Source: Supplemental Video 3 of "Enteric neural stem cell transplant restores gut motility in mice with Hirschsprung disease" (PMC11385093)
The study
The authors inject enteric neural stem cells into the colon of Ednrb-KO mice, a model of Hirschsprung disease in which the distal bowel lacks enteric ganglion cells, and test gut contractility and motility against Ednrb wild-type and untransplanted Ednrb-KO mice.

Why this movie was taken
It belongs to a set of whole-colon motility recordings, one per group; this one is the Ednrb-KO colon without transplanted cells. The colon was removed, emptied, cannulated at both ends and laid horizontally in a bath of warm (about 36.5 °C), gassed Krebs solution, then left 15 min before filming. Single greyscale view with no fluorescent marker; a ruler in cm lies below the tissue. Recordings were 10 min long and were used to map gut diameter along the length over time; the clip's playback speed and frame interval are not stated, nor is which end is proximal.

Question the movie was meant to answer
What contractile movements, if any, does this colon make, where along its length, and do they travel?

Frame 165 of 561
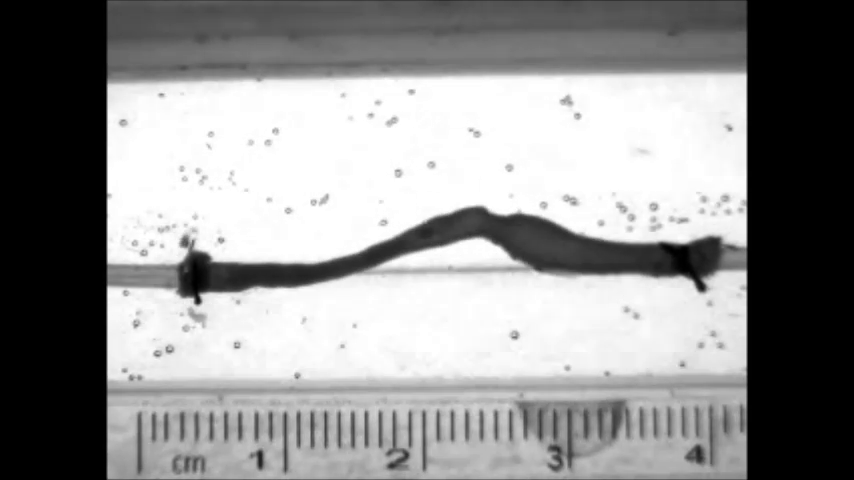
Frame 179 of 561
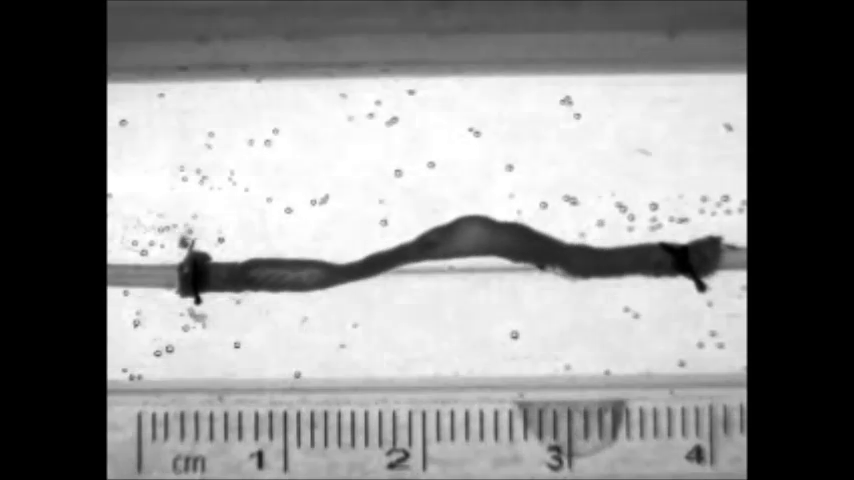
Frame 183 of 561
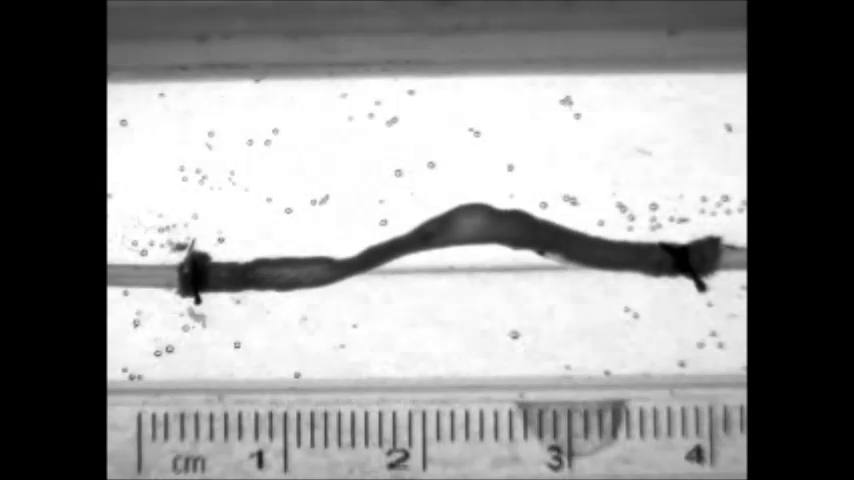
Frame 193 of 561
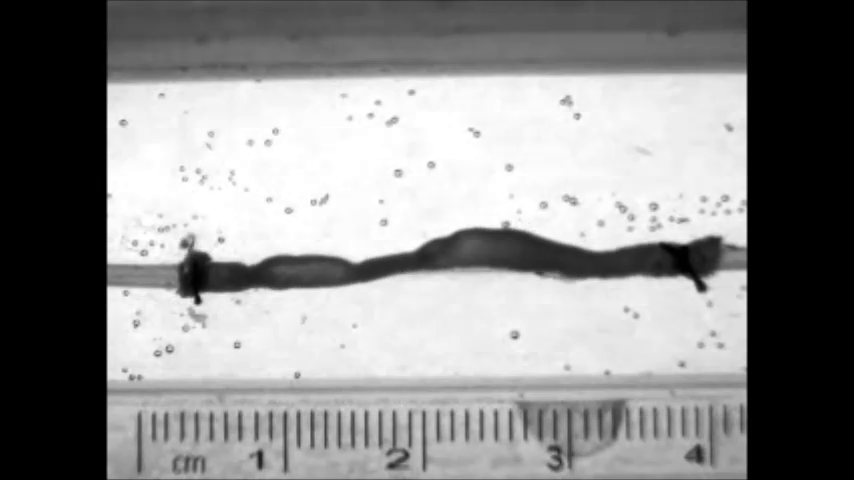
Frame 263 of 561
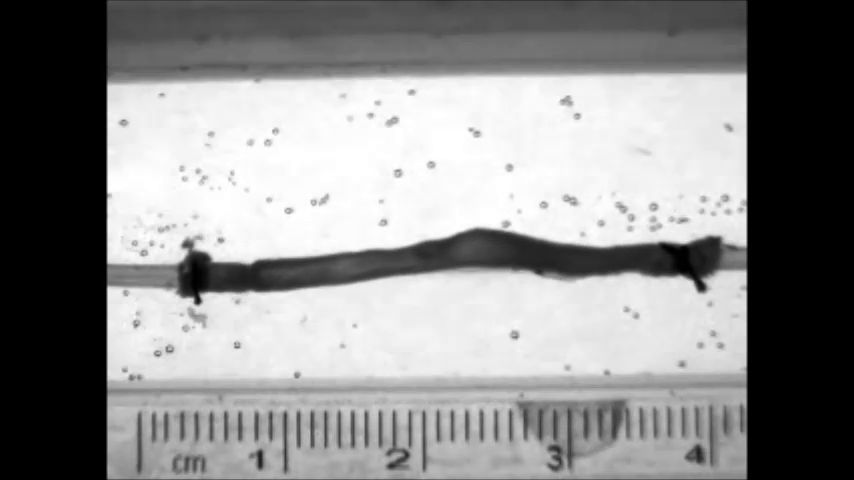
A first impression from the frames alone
Failed transport may reload the next wave: a self-repeating squeeze, backflow, refill cycle. Seen: after each backflow the remaining neck opens and the tube becomes evenly filled (about 241-263 and 513-525). Only then does a new neck leave 0.8 cm (near 285) or form there (by 561). Pinches at the same site while the old squeeze persists do not become large waves. Inference: the slow rhythm may be set by release and refilling, with returned fluid stretching the initiation zone, and not only by a free-running pacemaker. Recovery from refractoriness would give the same order. In this reading the obstruction recycles the same load. One complete cycle and a possible third start are weak evidence.

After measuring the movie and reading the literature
Gut without nerve clusters: squeeze follows reopening
In one mouse colon lacking nerve clusters, a slow squeeze pushes fluid into a bulge, the fluid runs back, and the one following big squeeze that we see leave does so only after the squeezed stretch has reopened; what causes this order is untested.

The tests that would settle this cannot be done here: nobody drained or added fluid, blocked relaxation, or filmed enough cycles. What follows is one colon, two large waves, two releases, and only one departure seen after a release.

A colon without enteric ganglia would be expected to squeeze without transporting, and this movie shows how such a failure can repeat. A constriction leaves a site near 0.8 cm, creeps rightward, speeds up and fills a bulge at 2.1-3.1 cm. The bulge then empties backwards.

The reported order is seen. After release the left end refills within seconds (frames 168 and 445), while the middle stays narrow for about 95-100 frames, reopening near 260 and 535. A volume proxy shows the bulge losing roughly what the left gains, with a stable total, so the load is probably reused.

The proposed trigger, stretch at the starting zone, is not favoured. That site pinched three times after each release. Four of four early pinches failed, one third pinch departed, and the other third pinch is cut off by the end of the clip. The site was no less distended before the failures than before the departure. The neck ahead did differ: 18-24 px at failures, 27 px at the departure, and about 26 px when wave 1 left.

That makes slow relaxation of the neck a reasonable gate, but several measurements count against a clean rule. Pinch 2 of cycle 1 was still held as the neck widened to 26 px and then relaxed without leaving. Before wave 1 the site stayed pinched for some 15-20 frames with the neck open. Time since release ranks the pinches just as well. In wild type, where necks reopen promptly, onset timed from reopening was no more regular than onset timed from the previous wave. So refilling, recovery of the muscle, and elapsed time remain unseparated.

Neither of two other motility movies, wild type and transplanted KO, shows the long neck; there is no second untransplanted KO.

The paper plots the cycle in Fig 6A, captions propagating complexes as absent in KO, and in the passages read does not discuss backflow or timing. The general idea is in print for rabbit colon: backflow after each contraction, redistribution as a likely cause of the next, and a delay ascribed to a cyclic threshold. What remains new is the lasting neck in aganglionic bowel with pinches failing behind it, and it needs more cycles before anyone relies on it.

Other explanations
These overlap and do not sum to 100%.
1. Stretch of the starting zone alone by returned fluid (reader's specific form), ~10%. For: the zone is full before departure. Against: 31.6 and 31.7 px before the two failures and 30.2 px before the departure in cycle 1; 30.4 and 30.8 px before cycle 2 failures; full ~110 frames before wave 2 left.
2. Load of the whole segment, ~30%. For: projected area x240-440 at the preceding peak rises 5247→5563→5935 px and only the last departed. Against: in wild type, wave onset was not more regular from reopening (CV 0.13-0.22 at 4 sites) than from the previous onset (CV 0.11-0.13; 6-7 waves), though wild type has no comparable neck. No drain test.
3. Refractory recovery or a release-linked clock not involving filling, ~40%. For: third pinches come at +113 and +123 frames. Against: nothing here separates it from 2.
4. Free-running slow pacemaker, ~20%. For: only two departures. Against: departure 1→2 took ~235 frames, while ~275 passed after the second without a third leaving.
5. Refill through the left cannula, ~10%. For: a proximal reservoir is described for the pressure recordings. Against: bulge loss roughly matches left gain and total is stable within ~5%.
6. Imaging artefact, <3%: visible in raw frames and across thresholds.

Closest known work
PMC3997013 (opened, passages read), nearest: rabbit distal colon, closed preparation. Fluid flows passively back after each peristaltic contraction; this redistribution is named a likely cause of the next; propagating contractions follow larger distension than non-propagating ones; yet return of fluid does not immediately trigger another, ascribed to possible cyclic threshold changes. Same: returned fluid, failed and propagating contractions, delay. Differs: innervated gut, ~30 s intervals, several mm/s, no slow-reopening neck in the passages read. Left as new: the persisting neck in aganglionic bowel and pinches failing while it lasts.
PMC4021129 (passages read), mouse: CMMCs 1.9 per min with pellets, 0.16 per min when flushed. Same: content affects rhythm. Differs: ganglionated, no refill cycle.
PMC12702922 (passages read), human Hirschsprung muscle strips: spontaneous atropine-insensitive contraction persists. Differs: no fluid transport.
PMC3618275 (not opened, search abstract only), rat long-distance contractions.
Barnes and Spencer on ls/ls mice, cited by the source, was not opened.

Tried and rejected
Local stretch as discriminator: not different before failed and departing pinches. Reader's regularity test in wild type: reopening did not predict onset better than the previous onset at any of 4 sites by CV; not runnable in the KO. Volume loss at release in the first analysis: mostly the arched tube leaving my window. Low volume in frames 28-100: brightening, since the unmoving stub also reads thin. Wild type and KO + cells as repeats: local contraction 6-17 frames for complete main wild-type waves (one local 22-frame event) and 4-19 in KO + cells, versus 47-118 in KO. Two searches for refill or reload cycles and one for aganglionic propagating contractions gave no identical report.

